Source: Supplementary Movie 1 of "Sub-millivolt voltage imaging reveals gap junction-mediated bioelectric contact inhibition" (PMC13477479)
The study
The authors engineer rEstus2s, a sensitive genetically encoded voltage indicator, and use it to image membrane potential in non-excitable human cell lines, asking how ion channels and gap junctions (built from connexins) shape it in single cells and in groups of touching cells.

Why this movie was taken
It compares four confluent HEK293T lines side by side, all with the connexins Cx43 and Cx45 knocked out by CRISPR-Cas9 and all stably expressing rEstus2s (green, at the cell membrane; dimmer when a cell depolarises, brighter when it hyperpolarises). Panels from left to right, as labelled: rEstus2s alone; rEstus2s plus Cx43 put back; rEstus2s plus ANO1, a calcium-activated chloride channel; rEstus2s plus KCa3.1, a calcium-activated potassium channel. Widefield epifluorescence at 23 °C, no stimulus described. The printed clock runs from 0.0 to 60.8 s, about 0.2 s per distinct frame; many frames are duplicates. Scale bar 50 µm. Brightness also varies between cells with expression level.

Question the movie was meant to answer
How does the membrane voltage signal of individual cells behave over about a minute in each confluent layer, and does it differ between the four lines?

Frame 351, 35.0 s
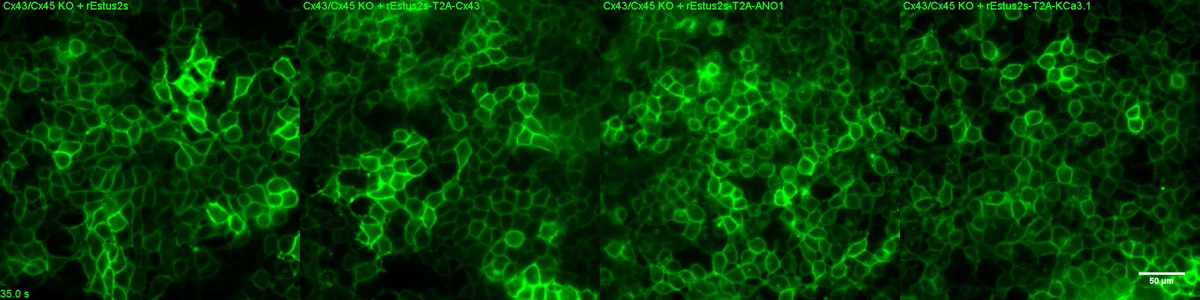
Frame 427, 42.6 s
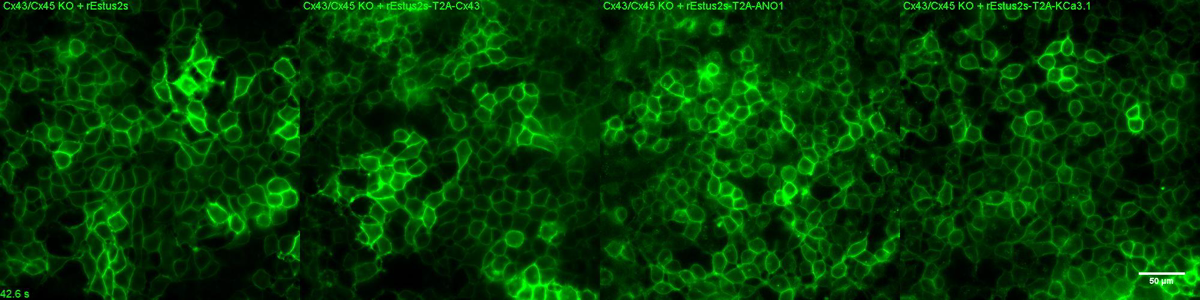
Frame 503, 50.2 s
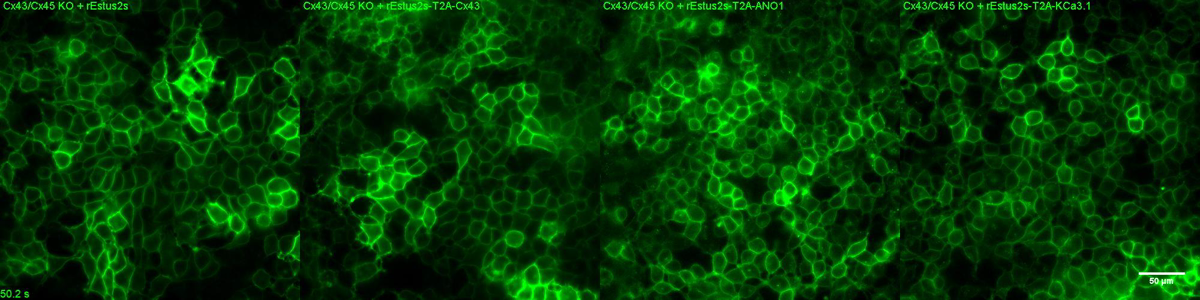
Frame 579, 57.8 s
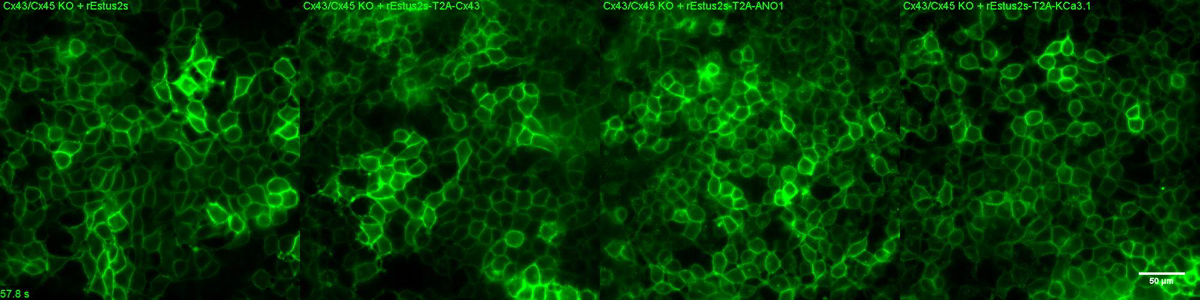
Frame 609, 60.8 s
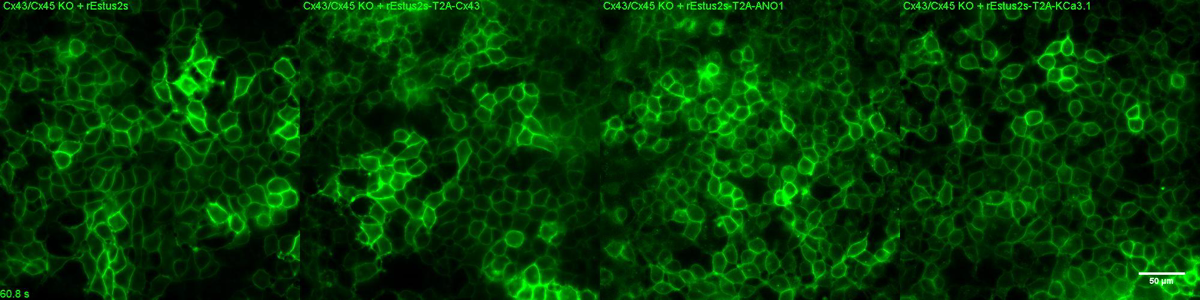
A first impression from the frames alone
KCa3.1 cells step between two fairly flat voltage levels, suggesting a two-state (bistable) membrane. Seen: one cell sits about 25-30% above rest, drops to rest near 47 s, returns to the raised level within a second, and leaves it near 55 s. Another holds a flat plateau for about 7 s. Established: hyperpolarisation increases the driving force for calcium entry, and calcium opens KCa3.1. Inference: these could form a positive feedback loop that latches a nominally non-excitable cell up or down, rather than voltage simply following calcium. Saturation of KCa3.1 near the potassium potential could give the same flat top without any latch.

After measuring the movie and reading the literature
Flat voltage plateaus are real; a latch isn't shown
Two of 153 outlined cells carrying the potassium channel KCa3.1 do jump, as first reported, to a flat, more negative voltage for seconds, and 11 of 153 show a flat event of at least 3 s, but most active cells are graded and voltage alone cannot tell a self-holding switch from a membrane that simply follows stepped calcium.

Untested first: calcium was not imaged and voltage was not clamped in this movie, so the cause of the plateaus cannot be settled from it.

What is seen. The first reader saw correctly. One low KCa3.1 cell hyperpolarises (brightens) at about 42.4 s, holds, falls almost to rest at 47.0 s, returns to the same level and leaves near 55.4 s. A middle cell is raised from about 33.8 to 42.4 s, with a partial dip and a gradual exit. Motion, clipping and repeated frames do not explain them.

How general. Of 153 outlined KCa3.1 cells, 28 have an event of at least 3 s and 11 a flat one; the other panels have 4 of 166 (control), 2 of 189 (ANO1) and 0 of 204 (Cx43). The mean event, 1.19 s, matches the paper's 1.14 s. Durations form one decaying tail and peaks within cells are graded. Among 68 strongly active cells only 7 have few intermediate levels; brief events inflate this measure, but of the 24 with a long event just 4 do. The claim "KCa3.1 cells step between two levels" therefore holds for a minority.

What it means. KCa3.1 cannot drive V_m past the potassium potential, so flat tops can arise without a latch; the sensor is not the ceiling. I simulated three cases. A latch and a membrane following stepped calcium look the same; a membrane following smooth calcium is rounder. The two named cells fall between, which counts against a purely smooth drive and does not single out a latch. Noise halves on one plateau but not clearly on the other. The low cell's return from rest within a second needs a memory slower than voltage, which could be calcium in either view. More long events in KCa3.1 than ANO1 cells point the way feedback would, yet gating differences do the same, and there is one field per line.

What is known. The source plots such plateaus, most clearly in Fig. 3f, where one sits within a broader calcium rise, and in Fig. 4f for this experiment. It shows that the events need KCa3.1 activity and calcium, and its review file names driving-force feedback as one possible reason for their length. The loop itself is established for KCa3.1. What is left is the formal two-state claim.

Decisive test: voltage and calcium together, then calcium under voltage clamp or without external calcium.

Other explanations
1. Two-state voltage-calcium latch, about 12%. For: two sharp occupancy peaks in the 2 named cells; repeated levels agree within about 2% in the low cell and about 10% in a second; long events commoner with KCa3.1 than with ANO1 (28 of 153 v 2 of 189 cells; among active cells 28 of 122 v 2 of 70, p 0.0001 at the 8% threshold, weaker at 12%, p 0.02), the direction expected if hyperpolarisation reinforces and depolarisation opposes calcium entry. Against: graded peaks and many intermediate levels in most of 68 active cells; durations have one decaying tail; the named cells are less sharp than the simulated latch; the low cell reached rest at 47.0 s yet returned within about a second, needing memory other than voltage; the middle cell left gradually. The ANO1 contrast also fits different gating.
2. Stepped local calcium or channel-cluster gating, voltage following, about 10% as the main cause of the flatness without approach to the potassium potential. Fits the authors' microdomain view and simulates as sharply as a latch.
3. Driving-force feedback that lengthens events without two stable states, about 12%. The authors name it. Not separable here.
4. Artefact (motion, focus, clipping, repeated frames), about 1%; rejected. Neighbouring ROIs of the low cell rise 3-11% in phase, probably spilled light or shared membrane; weak coupling not excluded.

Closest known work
Nearest: PMC13477479 (source, opened): same cells and events, plateaus plotted with calcium in Fig. 3f; what remains new is only the untested two-state idea.
PMC6213908 (opened, passages): states that KCa3.1, calcium entry and hyperpolarisation form a positive feedback loop; glioblastoma oscillations, no two-level plateaus in passages read.
PMC7084896 (opened, passages): T-cell voltage oscillations, reduced in amplitude by TRAM-34 and stopped without external calcium.
PMC9652252 (opened, passages): spontaneous hyperpolarising "blinks" and "waves" in MDA-MB-231, reduced by apamin and iberiotoxin.
PMC11132041 (opened, passages): earlier rEstus paper, spontaneous V_m changes in HEK293T, A375, MCF7.
PMC4303742 (opened, passages): theory of bistable endothelial voltage; asks whether calcium-sensitive potassium currents contribute.
PMC4608135 (opened, passages): theory of resting-voltage bistability from voltage-gated channels.

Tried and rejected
First simulation had no latch for comparison; the first latch simulation gave no usable run; the repaired one showed the measure cannot tell latch from stepped calcium, so my earlier reading that the movie argues against a latch was softened to "cannot tell". A third ROI failed. A first event count was double-counted (replaced by). Two automatic transition times were invalid. Noise fall as a mark of saturation: inconsistent. Event-level Fisher test (33 of 475 v 2 of 194) treats events as independent; replaced by cell-level counts. Some long events may be drift. Searches for bistable KCa3.1 voltage found no direct report, titles and abstracts only.

